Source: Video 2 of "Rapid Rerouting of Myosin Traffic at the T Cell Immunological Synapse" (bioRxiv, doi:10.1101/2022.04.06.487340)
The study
The authors track single myosin motors on the actin networks of T cells placed on activating or non-activating antibody-coated coverslips. In this "ex vivo" motility assay, cells are opened with detergent, their actin is fixed and stabilised, and purified fluorescent myosin is added with ATP. The cells are therefore not alive; the moving objects are added motors.

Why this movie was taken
It is the myosin-5 recording on an activating surface. A Jurkat T cell (human line, clone E6-1) sat on anti-CD3/CD28 antibodies for about 5 min before opening; no inhibitor is mentioned. Red: actin, TMR-phalloidin; according to the methods, one actin image is taken before the myosin series, so red is not expected to change. Green: recombinant YFP-tagged myosin-5 motors. Single panel, TIRF microscopy, 30 × 30 µm field. Recorded at 2 Hz (0.5 s per frame), 400 frames, about 200 s; playback is 10x. No clock or scale bar in the frames.

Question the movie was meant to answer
Where on the cell's actin do myosin-5 motors land and run, and in which direction do they travel relative to the cell centre?

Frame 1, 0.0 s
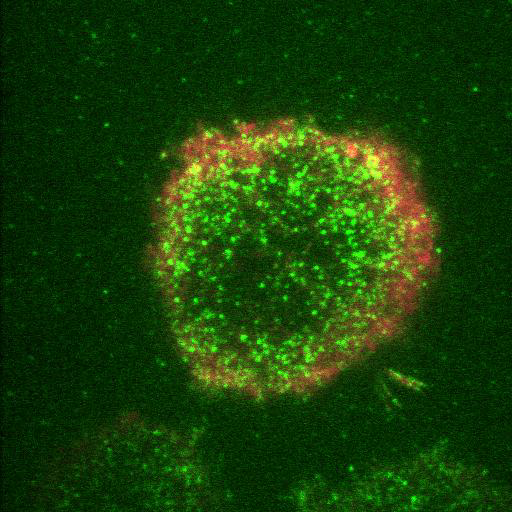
The actin skeleton of a Jurkat T cell, spread on activating antibodies and then opened and stabilised, now serves as a fixed track for added myosin-5. In living T cells at such contacts, branched actin grows in an outer ring with barbed ends mostly facing the membrane, contractile arcs lie further in, and the centre is actin-poor. Myosin-5 is a two-headed motor that walks processively toward barbed ends, using ATP for steps of about 36 nm. Its runs should therefore report filament polarity, as well as which filaments are open to a cargo motor; outward travel is the simple expectation, but the layout of this cell's filaments has to be tested.

Motors already decorate the network when recording starts. Phalloidin marks a dense, ragged actin rim, yet the brightest myosin-5 spots crowd just inside it, over much dimmer actin, and thin out toward the middle. Few spots sit on the bare coverslip, so most binding is probably to actin; thin actin bundles outside the cell edge carry motors too. The inner crowding could reflect better access, longer dwell or stalled motors, and the brightest spots may be several motors together. One frame cannot separate these, or show direction.

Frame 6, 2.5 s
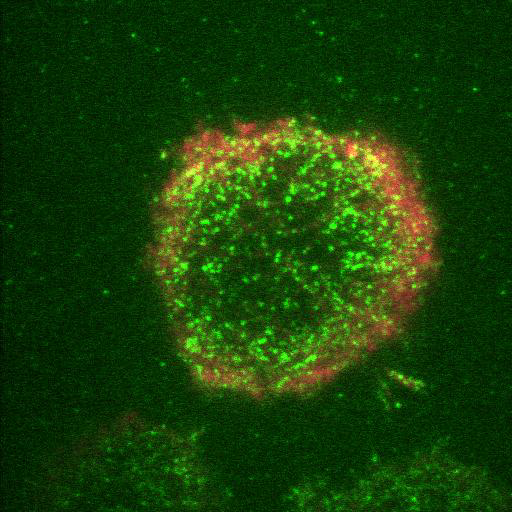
Myosin-5 is active on this network, and in the crowded band it walks mainly toward the cell centre. Within 2.5 s most of the bright spots inside the actin rim have been redistributed, while a few motors stuck to the bare coverslip stay exactly in place, so drift of the sample cannot explain the change. This weakens my earlier idea that stalled motors cause the inner crowding. The crowded band itself persists with only slightly lower signal, so motors probably land, step and detach there continually. A cluster on one side of the inner band keeps its place but changes shape, perhaps because several motors share a favoured actin site.

From one half-second frame to the next, the motor pattern in the band shifts inward far more than outward. Steps between frames are short, about 0.1 µm, against roughly 0.5 µm between neighbours, so many runs can be followed. Because myosin-5 walks toward barbed ends, many filaments it uses here must point their barbed ends inward, the opposite of my simple expectation. Some spots also form short rows, including one along the inner rim, which suggests motors strung along common filaments or bundles.

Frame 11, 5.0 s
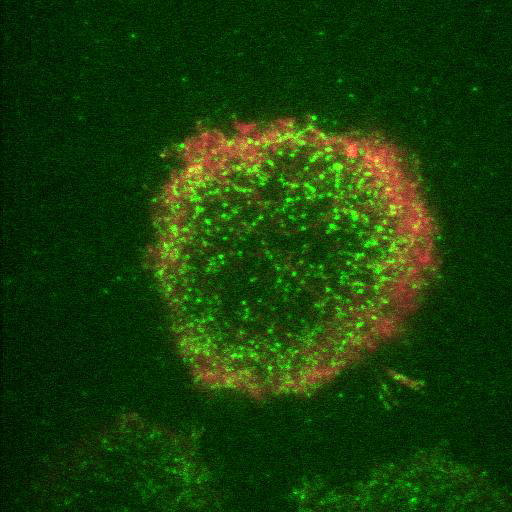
Myosin-5 keeps turning over on a fixed track, with two directions of travel in two places. In the crowded band, runs followed through successive frames still go mainly toward the cell centre. Outside the cell, motors on the thin bundles step the other way, away from the cell; one on the fainter bundle, setting off at about 2 s, covers roughly 0.7 µm. The bundles therefore hold barbed ends pointing outward, as expected of a protrusion core, whereas many filaments under the cell hold theirs pointing inward.

Bright motors appear and vanish at many sites from one half-second to the next, and because new spots keep arriving, bleaching alone cannot explain the change. The row along the inner rim has gone and other short rows have formed, although the filaments are stabilised, so a row probably marks several motors briefly sharing a track. The densest cluster in the inner band has also broken into separate spots, which weakens my suggestion of a favoured site there.

Bright motors still do not pile up at the outermost rim. Inward walking would carry them away from it, but poor access to the rim would look similar.

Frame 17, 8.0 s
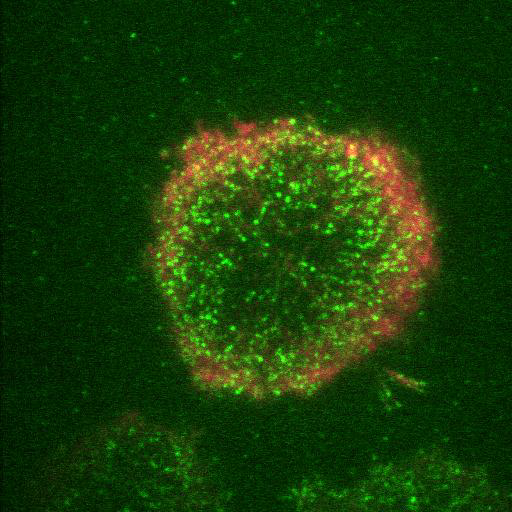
Myosin-5 keeps exchanging while its spatial pattern holds: the inner band stays crowded and the actin-poor centre sparse, even though individual bright spots rarely keep their positions over these 3 s. Travel in the band is still mainly inward. Beside the broadest part of the rim, one motor can be followed for about 0.9 µm toward the centre between 3.0 and 8.0 s, just under 0.2 µm/s. That is slower than the 0.69 µm/s reported for single myosin-5B in ample ATP (PMC6054644); a different construct, less ATP or a crowded track could each account for it.

Motors also reach the dense rim. Distinct spots now dot the outer actin, including a patch that looked almost motor-free at 5.0 s, and a few sit at the very edge. My suggestion that poor access keeps motors out of the rim therefore needs softening: access may be reduced, but it is not blocked. With most followed runs heading inward, these motors more likely landed at the rim than walked out to it.

A new short row crosses the sparse zone inside the band, probably several motors sharing a filament too faint to stand out in phalloidin.

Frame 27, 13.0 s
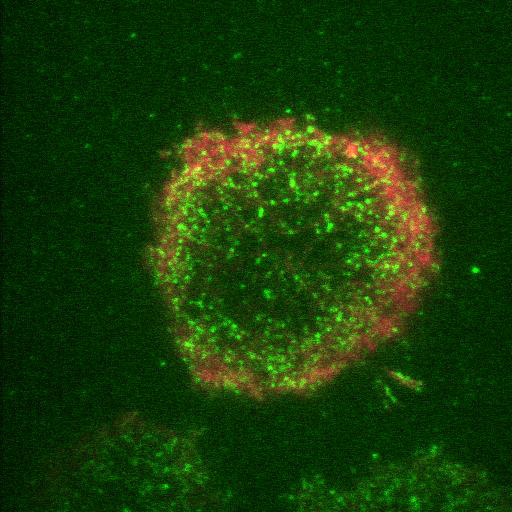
Myosin-5 continues to exchange on the network and to run mainly inward, but not all motors behave alike. Most bright spots differ from one sampled moment to the next; of the clearly radial runs starting in these 5 s, about five go inward for each one going outward. One bright spot on the inward side of the crowded band, however, stays in nearly the same place from about 9.5 to 13.0 s, changing only slightly in shape. Several processive motors could be visiting a favoured filament site, or one motor or a small aggregate could be stalled there, so I was too quick to weaken those ideas for every site.

The whole network has become less crowded. By 13.0 s motor signal has fallen by roughly a quarter in the band since recording began, and a little more in the actin-poor middle, probably through bleaching or loss of early-bound motors. New arrivals keep the pattern going.

On bare coverslip, one motor or aggregate appears by 9.0 s, sits still through 11.5 s and is gone by 12.0 s. Non-specific sticking, then, can also be brief, and disappearance alone does not prove a run has ended. Both outside bundles carry motors at 13.0 s, the brighter one having refilled.

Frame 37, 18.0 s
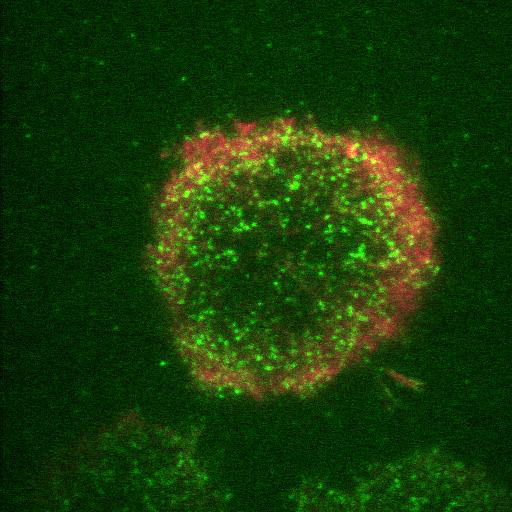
Myosin-5 keeps turning over, but some tracks are used repeatedly. On the inner side of the crowded band, motors occupy nearly the same short line at 14.0, 15.5, 16.5 and 17.0 s, and spots still lie along it at 18.0 s as their spacing changes. This recurrence strengthens the idea of motors sharing a fixed filament or bundle, and shows I was too quick to treat such rows as only brief. The line lies roughly parallel to the cell edge, whereas a short row on a neighbouring flank, visible at 15.5 and 17.0 s, points radially. Not every track, then, leads straight in or out; concentric arcs, which in T cells are built of antiparallel filaments (PMC5560663), could account for some edge-parallel ones.

Where runs are radial, most still head inward. Beside the broadest rim, a motor moves about 0.6 µm from the inner band toward the middle between 12.5 and 17.0 s.

One bright site near the longer row stays occupied throughout, changing shape and brightness, which still fits either repeated visits or stalled motors. The outside bundles carry fewer motors by 18.0 s, while an actin-rich rim patch gains some.

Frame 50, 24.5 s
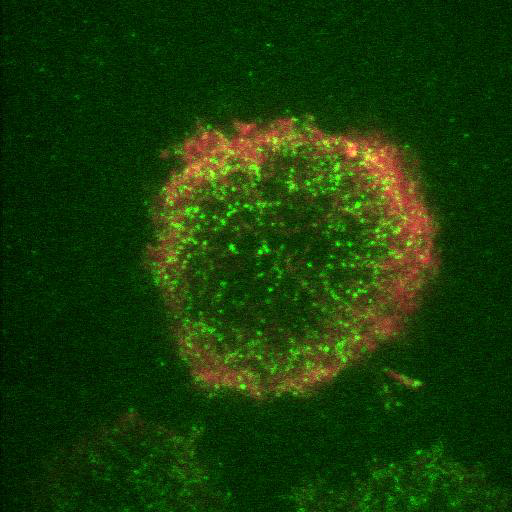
Myosin-5 keeps landing and exchanging on the fixed actin, still most densely in the inner band, and its radial runs there remain mostly inward, about six for each outward one in this interval. At 20.0 s, a faint row of motors on one flank points roughly from the band toward the cell's middle, so some radial track probably extends into the actin-poor zone. By 24.5 s, another row follows the inner margin of the band. Tracks of both orientations are therefore open to the motor.

Dwell also differs between sites. The dense cluster on one flank at 18.0 and 19.0 s has dispersed by 21.0 s, whereas a site on another part of the inner band is occupied in nearly every sampled view. In the sparse middle, a bright spot holds its place from 22.5 to 24.5 s, perhaps a stalled motor, small aggregate or repeatedly visited site.

The brighter outside bundle carries a motor spot near its far end at 24.5 s. Motors can be followed moving along this bundle away from the cell, so its barbed ends face outward and this spot probably marks motors pausing near the end of the track. External and internal actin thus send the same motor in opposite directions.

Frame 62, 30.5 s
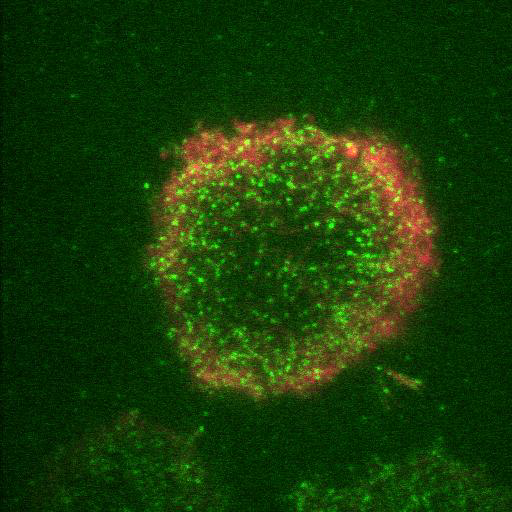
Myosin-5 keeps exchanging on the fixed actin, with inward runs still outnumbering outward ones in the band. Dwell varies sharply between sites in the actin-poor middle: of the two bright spots there at 24.5 s, one fades over about 2 s, whereas the other keeps returning at nearly the same place through 30.5 s, dimming briefly on the way. A stalled motor, a small aggregate or repeated visits to a favoured site all remain possible.

The tracks remain mixed in orientation. At 26.5 s a short, nearly continuous line of motor signal lies along one flank, roughly parallel to the cell edge, and is no longer distinct at 27.5 s. By 30.5 s several spots on the opposite flank are drawn out radially, as expected of motors moving along or strung along radial filaments.

The far end of the brighter outside bundle stays occupied from 24.5 to 27.5 s, then dims. A motor then runs more than 1 µm outward along this bundle from about 28 s. With traffic on the bundle directed away from the cell, motors pausing near barbed ends explain the occupied far end more simply than repeated binding there.

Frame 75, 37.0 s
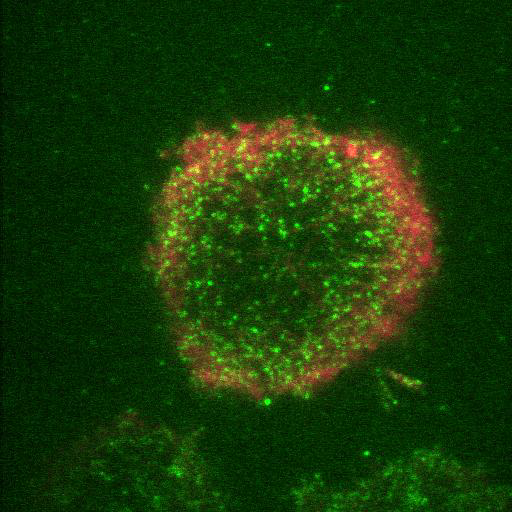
Myosin-5 repeatedly uses radial tracks on one flank of the inner band, next to the broadest part of the actin rim, and moves along them toward the centre. The radially drawn-out signal of 30.5 s recurs nearby at 31.5 and 32.5 s, and a clear streak returns at 36.0 and 37.0 s while the spots around it change. From about 30 to 37 s one motor on this flank can be followed for roughly 1.1 µm from the inner band into the actin-poor middle, near 0.15 µm/s. Motion along the same axis as the streaks favours real radial filaments over chance alignment of neighbours, and puts their barbed ends toward the centre.

The middle also recruits motors. One site there is occupied at most sampled moments from 31.5 to 35.0 s, shifting slightly, and by 37.0 s a small group of bright spots lies nearby. Sparse filaments, too faint to stand out in phalloidin, probably support this binding, and inward runs may deliver some of these motors.

Just outside the cell edge, a bright spot stays put from 34.0 to 37.0 s at constant brightness, so it is probably a stuck aggregate rather than a walker. The fainter outside bundle has refilled with motors.

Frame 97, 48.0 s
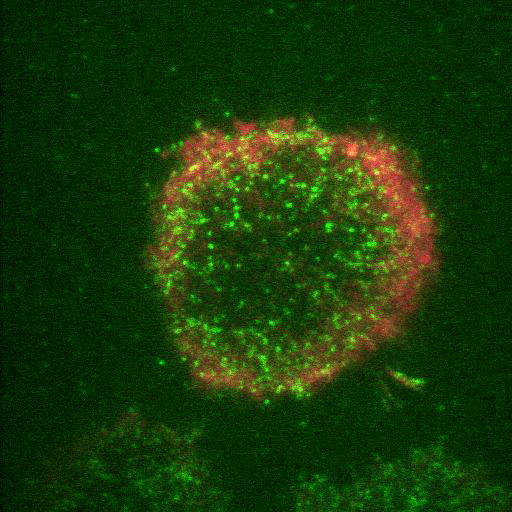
Myosin-5 keeps exchanging in the same inner band, and its use of edge-parallel tracks is now clearer. By 48.0 s, two short rows of motors run along the inner side of one flank, parallel to the nearby edge, at the border of the actin-poor middle. One includes a site occupied at 44.5, 46.0 and 48.0 s, perhaps a slow motor or a favoured landing point on that filament. On the opposite flank, radial streaks recur at 42.5 s, so the axis of the tracks seems to vary around the cell. Across the band, clearly radial runs go inward more than twice as often as outward.

The group of bright motors in the middle at 37.0 s has dispersed by 40.5 s, so binding there remains temporary.

At 48.0 s several motors sit at the ragged outer margin, including one beside a small protrusion; the outermost actin shows little inward or outward bias, so these probably landed there. Signal is strong along the far half of the brighter outside bundle, as its outward traffic would produce if motors paused near the end. The spot I called stuck outside the edge persists through 46.0 s, then dims, suggesting release or bleaching.

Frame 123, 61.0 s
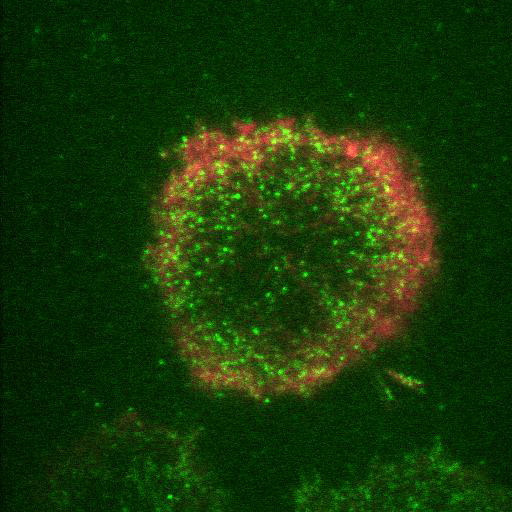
Myosin-5 landing and detachment stay balanced after a minute: the crowded inner band neither empties nor builds up a pile of motors at the rim. Inward walking helps explain this, since motors binding at the outer side of the band are carried away from the edge. In this interval inward runs outnumber outward ones by nearly four to one. Runs are short, mostly around half a micrometre, so most end within the band and few motors reach the middle. The broadest actin rim remains the least decorated for its phalloidin signal, so reduced access there is still possible.

The two short rows of 48.0 s have broken up. On the neighbouring flank, however, spots recur along the sharp border between band and middle through 61.0 s, suggesting long-lived edge-parallel actin that recruits successive motors. In the middle, a short oblique row appears at 50.0 s and similarly oriented signal returns nearby at 56.5 s, supporting sparse filaments there. Several separate bright motors occupy this zone by 61.0 s.

The far half of the brighter outside bundle brightens further until about 53 s and then loses roughly a third of its signal, so motors delivered outward pause near its end only for a time. The fainter bundle carries a few motors again.

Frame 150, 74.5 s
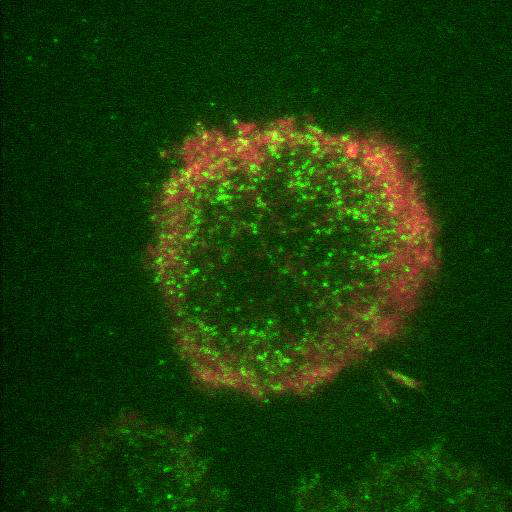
Myosin-5 keeps using the same radial tracks on the flank beside the broadest actin rim. Motor signal there is drawn out along the centre-to-edge axis at 63.0, 68.0, 72.0 and 74.5 s, in the region where I first noted streaks at 30.5 s. Recurrence over more than 40 s, while individual spots change, fits successive motors following long-lived radial filaments between the inner band and the rim. Followed through consecutive frames, motor signal on this flank shifts steadily inward at about 0.15 µm/s, so these filaments present their barbed ends toward the cell centre.

Elsewhere, motors form edge-parallel rows again at 72.0 and 74.5 s, along the inner border of the band nearest the neighbouring cells. A tight group on another flank at 65.5 s has dispersed by 68.0 s, so crowding at single sites stays brief.

The separate bright motors in the middle at 61.0 s have mostly gone by 63.0 s. Later visitors are scattered and few, as expected where filaments are sparse and most inward runs stop short of it. The inner band stays crowded with no build-up at the rim.

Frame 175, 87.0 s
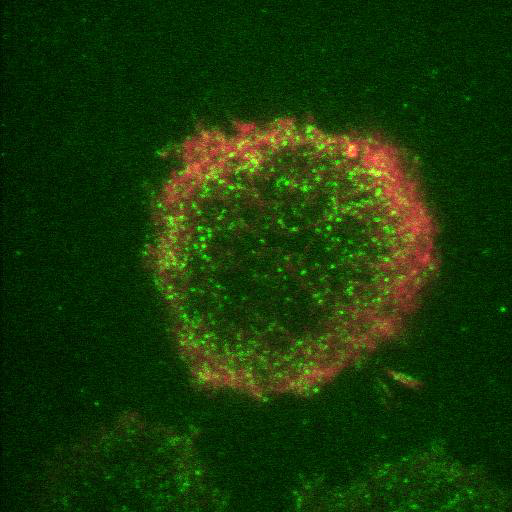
Myosin-5 keeps exchanging across the same fixed network, and its binding in the middle again looks sparse but tied to certain filaments. A short oblique streak of motor signal appears there at 76.5 s and is gone by 78.5 s. It could be a motor moving during the exposure or two or three motors in a row. Spots recur close to one another in this zone at 81.0, 83.0 and 87.0 s, suggesting a thin filament visited repeatedly, though a slow motor is possible.

On the flank opposite the broadest rim, a tight group forms on the inner side of the band by 87.0 s. Near the broad rim, spots form short oblique rows, and motors there still run inward: one covers about 0.9 µm toward the centre from 77 to 81 s. In the band as a whole, inward runs outnumber outward ones by more than three to one. Motors also recur at a small outer protrusion at 76.5, 83.0 and 85.0 s, so peripheral actin can bind them.

A bright motor or aggregate on bare coverslip stays put from 83.0 to 87.0 s, so sample drift does not explain the redistribution on actin.

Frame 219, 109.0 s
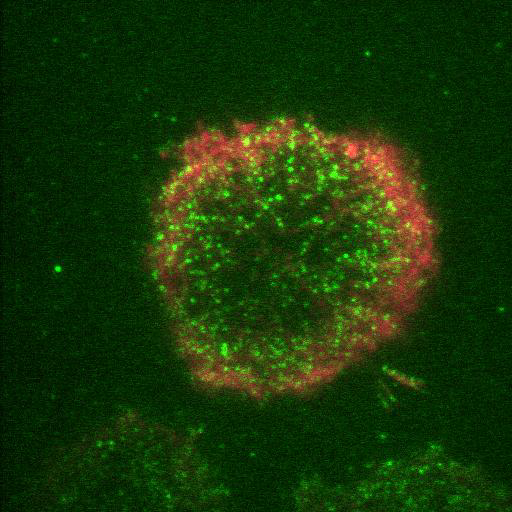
Myosin-5 still visits the fixed network at a roughly steady rate after nearly two minutes: new bright motors keep replacing old ones in the inner band, as expected if a pool in solution replenishes those that detach or bleach. A tight group on the band's inner side is present at 98.0 and 101.5 s but has largely dispersed by 105.5 s, so locally dense binding remains temporary.

Tracks of different orientation remain in use. A short oblique row crosses the inner band at 94.5 s and is not distinct by 98.0 s. By 109.0 s, signal beside the broadest rim is again drawn out radially, and a faint row on the opposite flank leads from the band toward the middle. Radial runs are still mainly inward; beside the broad rim one motor travels about 0.9 µm toward the centre between 84.5 and 89 s.

On the outside bundles travel is outward instead. A motor entering the fainter bundle runs about 1.2 µm away from the cell from roughly 92 s. At 109.0 s the brighter bundle has a motor at its cell-facing end, opposite the far end noted earlier, so occupied ends alone say little; it is the runs that show its barbed ends point away from the cell.

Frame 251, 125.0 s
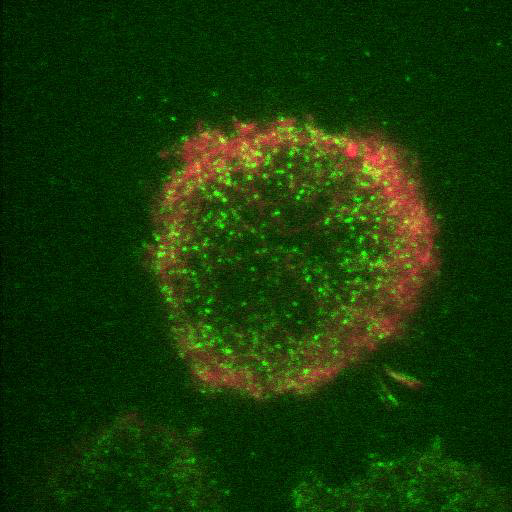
Myosin-5 keeps landing and detaching on the fixed actin, with the inner band still crowded after two minutes and no lasting pile-up at the rim. The sparse middle again shows binding along particular lines. At 117.0 s an oblique row of motors spans from the band into the middle and is no longer distinct by 119.5 s, while at 125.0 s a fainter row crosses the middle with a different orientation. Thin filaments of mixed orientation therefore probably span this zone, each used only briefly by a few motors.

On the flank opposite the broadest rim, radially drawn-out signal appears at 117.0 s, and short radial rows lie nearby at 125.0 s, supporting radial tracks on that side too. Inward runs in the band still exceed outward ones, by about two and a half to one; one motor leaves the broad rim's inner side and moves about 0.8 µm toward the centre from 117 to 122 s.

Both outside bundles carry motors at 122.5 and 125.0 s, the brighter one along much of its length, and the runs that can be followed on them go away from the cell. On bare coverslip, a motor or aggregate stays fixed from 109.0 to 117.0 s, then dims, by bleaching or release.

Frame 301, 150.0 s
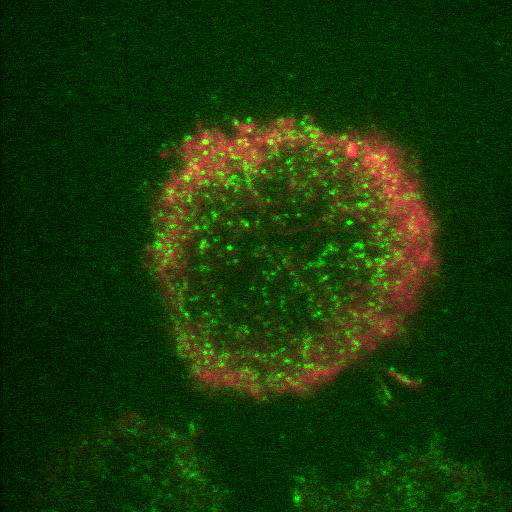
Myosin-5 keeps cycling on and off the fixed actin, and after 150 s the same division holds: many motors in the inner band, few in the actin-poor middle, and relatively few on the broadest rim. Local crowding is still short-lived. A tight group on the inner band opposite that rim at 129.0 s has broken up by 133.5 s, so motors there probably step away or detach rather than jam.

By 150.0 s an oblique row of motors links the middle to the band beside the broadest rim. On another flank, a thin streak points inward from the band, adding to the evidence that sparse radial filaments link the two zones. Traffic on such links is mainly inward: in the part of the band between the broad rim and the outside bundles, motors pass one after another along the same oblique line toward the centre, one covering nearly 1 µm from about 135 to 141 s. On the fainter outside bundle, a motor instead runs about 1.7 µm away from the cell from 144 s.

Several motors also dot the ragged outer margin, where actin clearly remains open to binding. Bright spots on bare coverslip at 141.5 s are gone by 146.0 s, consistent with brief non-specific sticking.

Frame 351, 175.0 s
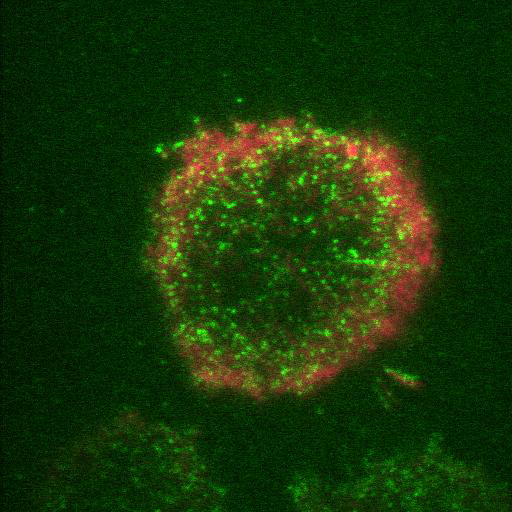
Myosin-5 repeatedly uses one radial track linking the actin-poor middle to the broadest actin rim, and its traffic on this flank flows from rim to middle. A row of motors lies along this line at 158.5 s, and by 175.0 s a thin, nearly continuous streak occupies almost the same line, extending nearly 3 µm through the inner band. At the 0.15 to 0.2 µm/s at which motors move here, one motor could not cover that in a half-second frame. My earlier suggestion of a single motor moving during the exposure therefore does not fit this streak. Several motors following each other along one filament or thin bundle is more likely, and the return to the same line supports a long-lived track with its barbed ends inward.

At 166.5 and 171.0 s, short rows nearby point in slightly different directions, so several filaments probably converge on this flank. On a neighbouring oblique track a motor covers about 1 µm inward from 160 to 163 s, faster than most. Motors also gather at a small actin fragment just outside the opposite upper margin by 175.0 s, and the brighter outside bundle is again decorated, with runs there still directed away from the cell.

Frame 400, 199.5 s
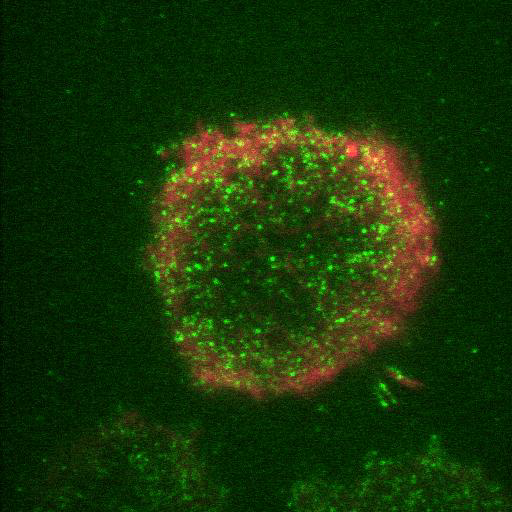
Myosin-5 is still cycling on the fixed actin as recording ends, with the inner band crowded, the actin-poor middle sparse and no lasting pile-up at the rim. On the flank by the broadest rim, the continuous streak of 175.0 s has broken into separate bright spots by 179.0 s, which supports several motors sharing that track. Motors recur near its line through 191.5 s, and by 199.5 s several short, roughly parallel rows there lie along the centre-to-rim axis. This flank therefore probably holds a set of radial filaments, and they still carry motors inward: one travels about 1.1 µm toward the centre between 193 and 199.5 s. A short radial row on the opposite flank at 179.0 s is no longer distinct by 183.0 s.

Outside the cell, the fainter bundle is well decorated at 195.5 and 199.5 s, while the brighter one carries motors mainly at its cell-facing end.

Myosin-5 has thus kept one habit to the end: under the cell its radial runs go mostly toward the centre, about three for each outward one in these last 25 s, and on the outside bundles they go mostly away from the cell. Actin under this activated cell therefore offers many inward-pointing barbed ends, not the outward bias first expected.

